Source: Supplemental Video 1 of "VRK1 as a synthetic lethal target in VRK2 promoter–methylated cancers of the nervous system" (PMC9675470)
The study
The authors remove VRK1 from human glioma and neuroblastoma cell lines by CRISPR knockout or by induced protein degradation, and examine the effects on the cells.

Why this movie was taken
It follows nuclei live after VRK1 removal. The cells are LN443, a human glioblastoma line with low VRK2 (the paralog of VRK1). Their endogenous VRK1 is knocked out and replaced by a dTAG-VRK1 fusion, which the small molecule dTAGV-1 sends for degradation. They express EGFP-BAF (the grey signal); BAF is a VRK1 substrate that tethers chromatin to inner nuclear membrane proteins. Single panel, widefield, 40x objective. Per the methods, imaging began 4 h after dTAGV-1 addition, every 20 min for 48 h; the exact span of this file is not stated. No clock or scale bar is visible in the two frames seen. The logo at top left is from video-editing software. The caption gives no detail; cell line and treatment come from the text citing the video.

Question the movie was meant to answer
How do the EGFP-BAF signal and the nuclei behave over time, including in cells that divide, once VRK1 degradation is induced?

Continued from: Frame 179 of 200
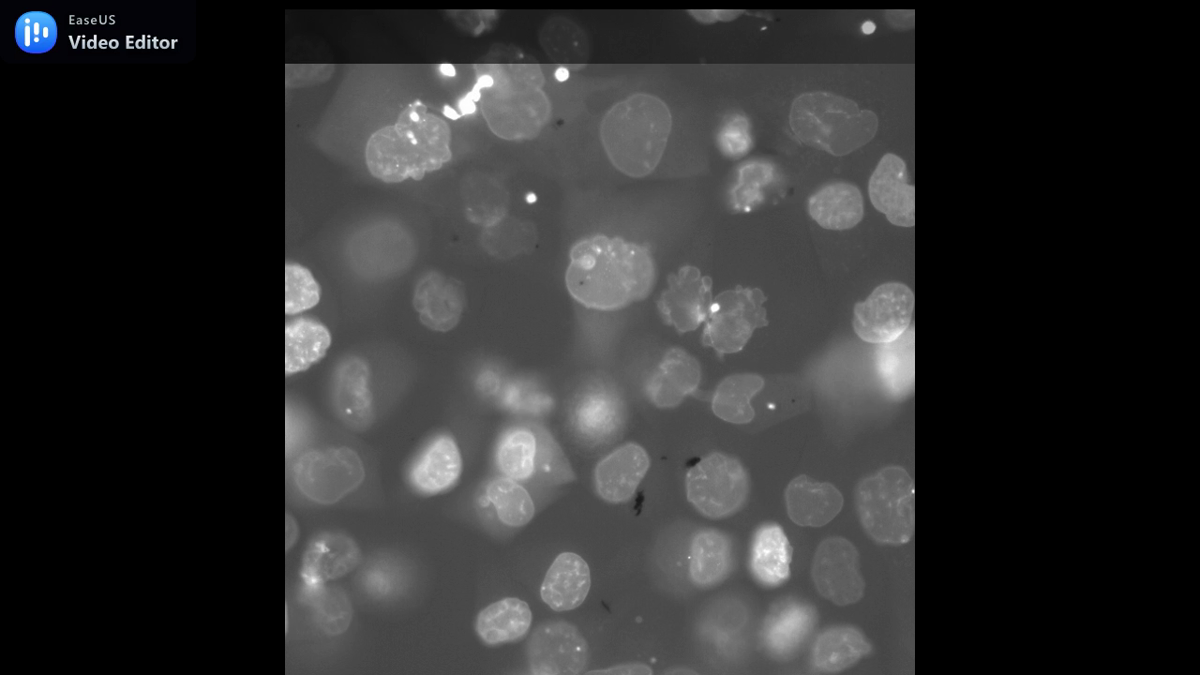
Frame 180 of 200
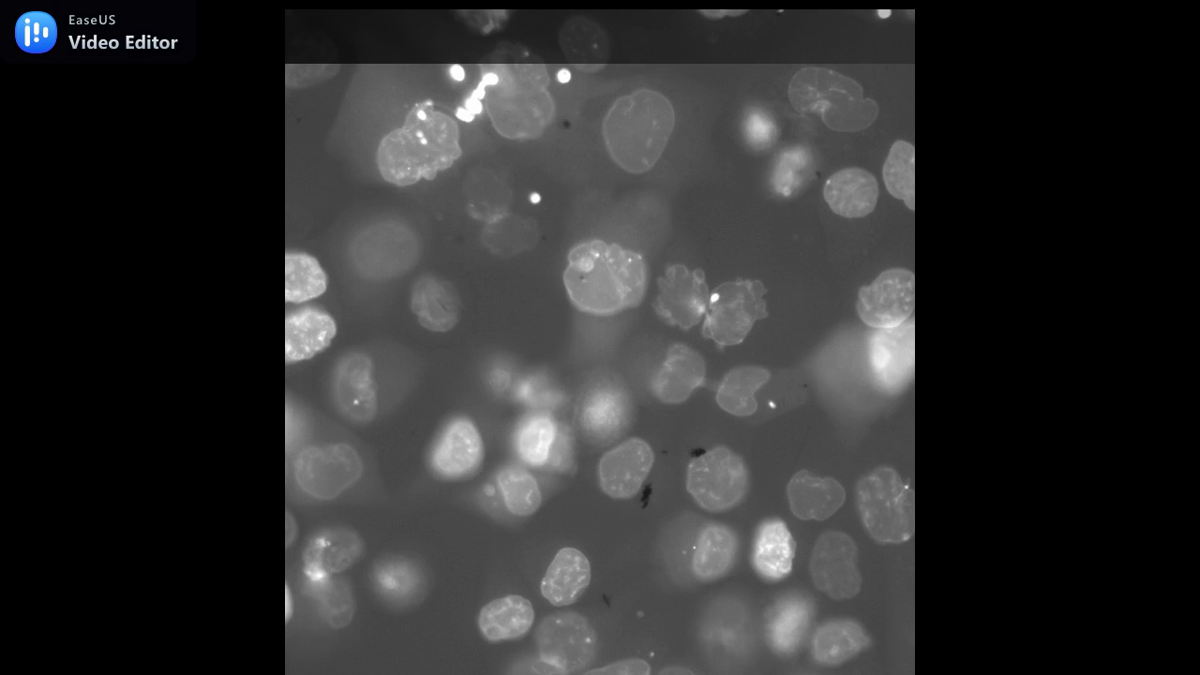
The crescent and its sister, beside the specks, keep rounding up over about one new time point. The ragged nucleus, sharply outlined a moment ago, blurs like its partner, and the two shift together. This shows both cells, or one binucleate cell, lifting off the substrate, but the loss of focus hides their chromosomes, so linked mitosis and death remain unresolved. The longer-rounded cells still show no daughters, and the bar near the lower right edge has not split.

The two daughters of the diffuse-BAF cell move apart. The upper one becomes brighter and less focused as its surrounding cytoplasm draws in, possibly early rounding. A small BAF-positive body that had lain against the lower nucleus now stands clear of it, which favours a micronucleus over a lobe and shows that this cell's division may not have been wholly normal either.

Interphase folds also rearrange: a long crease crosses the central nucleus, and a nucleus at the upper right indents while streaks fan from the notch, resembling the central nucleus's earlier cycle. The petal-like sisters keep their BAF-rich focus, and the faint process below them persists.

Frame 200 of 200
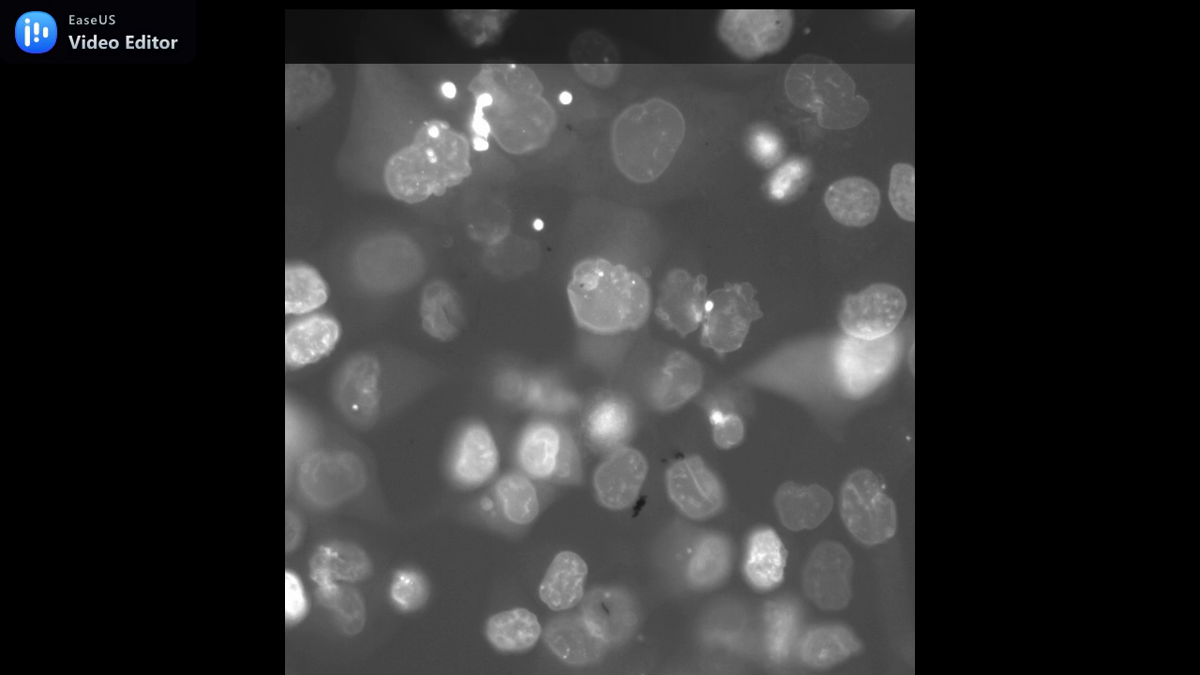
A daughter of one of the first BAF-coated divisions collapses: the notched nucleus below the petal-like sisters, one of the older lumpy pair. It keeps its size and rim until, within one or two time points, it shrinks abruptly, its cytoplasm retracts to a small haze, and a bright BAF focus forms beside a small rounded remnant, on the side facing its sister. Cell death is likely, but nuclear rupture could contribute, since BAF gathers on DNA exposed at ruptures in other cells. The faint process that joined it to its sister can no longer be followed clearly.

The rounded crescent pair becomes smaller and brighter without producing daughters, and the lower-left rounded cell returns to focus as one compact, granular body. Both outcomes favour pyknosis over productive division, though mitotic arrest or exit without segregation remains possible. The central rounded cell is still undivided after about five hours. The bar near the lower right edge also stays unsplit, about two hours after its nucleus lost its rim, which suggests a delayed metaphase if the plate reading is right.

Another interphase nucleus narrows, then gains a long deep fold. The small BAF body noted last time stays separate, favouring a micronucleus. The petal-like sisters end still lobed, with their BAF focus unresolved.

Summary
BAF links DNA to inner nuclear membrane proteins. In other work, VRK1 phosphorylation loosens that grip at mitosis, and dephosphorylation at mitotic exit lets BAF help gather chromosomes into one nucleus. The file holds 49 distinct images, most repeated for three or four video frames. At the methods' 20-minute interval it covers about 16 h, or up to 19 h if the longest holds hide a skipped image, starting about 4 h after dTAGV-1; these times are estimates.

Most nuclei began enclosed by BAF rims. By about 1 h (frame 16), condensed chromosomes carried dense BAF coats. They still segregated, and by 2–7 h (frames 34–72) had rebuilt rimmed but lobed nuclei, often joined by BAF-rich contacts or a probable chromatin bridge. One cell with diffuse BAF made one smooth and one folded daughter. From 7 to 12 h (frames 84–134), another BAF-coated cell went from prometaphase to two masses, sisters became more scalloped and interphase folds rearranged. From about 13 h (frames 159–200), several cells rounded up without visible daughters, including the bridged crescent pair, and one daughter of an early BAF-coated division collapsed. Delayed mitosis, failed division and death could not be separated.

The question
The movie answers partly. After induced VRK1 degradation, EGFP-BAF stays concentrated on condensed chromosomes in most cells whose mitosis can be read (frames 16, 34, 59, 84, 95 and 101, and probably 179). The daughters that can be followed re-form BAF-rimmed envelopes, but these are lobed, and most pairs stay in contact (frames 72, 76, 95, 109 and 134; one pair to 200). This matches VRK1 depletion in other cells, where BAF stays on mitotic chromosomes and anaphase bridges and misshapen envelopes increase [PMC8053085]. Many nuclei not seen to divide keep smooth rims, so deformity mainly follows division, though some undivided nuclei also fold or bleb.

It cannot attribute this to VRK1 loss: it shows no untreated control and no VRK1 readout, and frame 1 is already after treatment. Few divisions are visible, and the late rounded cells are out of focus.

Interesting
1. Sisters seem to share fates. One pair stays joined at a BAF focus from about frame 59 to frame 200, perhaps 12–13 h. The crescent and its sister, earlier tied by a probable bridge, compact together 12–14 h after their birth. The nucleus that collapses late had kept a faint process to its sister. Trapped chromatin could link sisters, or they could share cytoplasm. The persistent focus is clear; its nature is uncertain. Test with DNA, lamin and membrane labels, plus cleaved caspase-3 and phospho-histone H3.

2. A cell with bright cytoplasm shows diffuse mitotic BAF, the usual pattern in other cells [PMC8053085]. One daughter is smooth, the other folded, and a small separate body, probably a micronucleus, lies beside the smooth one. Residual VRK1 could release BAF, or overexpression could leave a soluble surplus that masks the chromosomal pool. This is one cell, so confidence is low. Measure VRK1, phospho-BAF and EGFP-BAF per cell, with FRAP on mitotic chromosomes.

3. The central nucleus, without a seen division, cycles through streaks, creases and rounded compartments (frames 76–200). This could be a slack envelope moved by the cytoskeleton; confidence is moderate, since stacked nuclei or rotation could mimic it. Test with confocal stacks, and with LINC-complex disruption or microtubule and actin inhibitors.

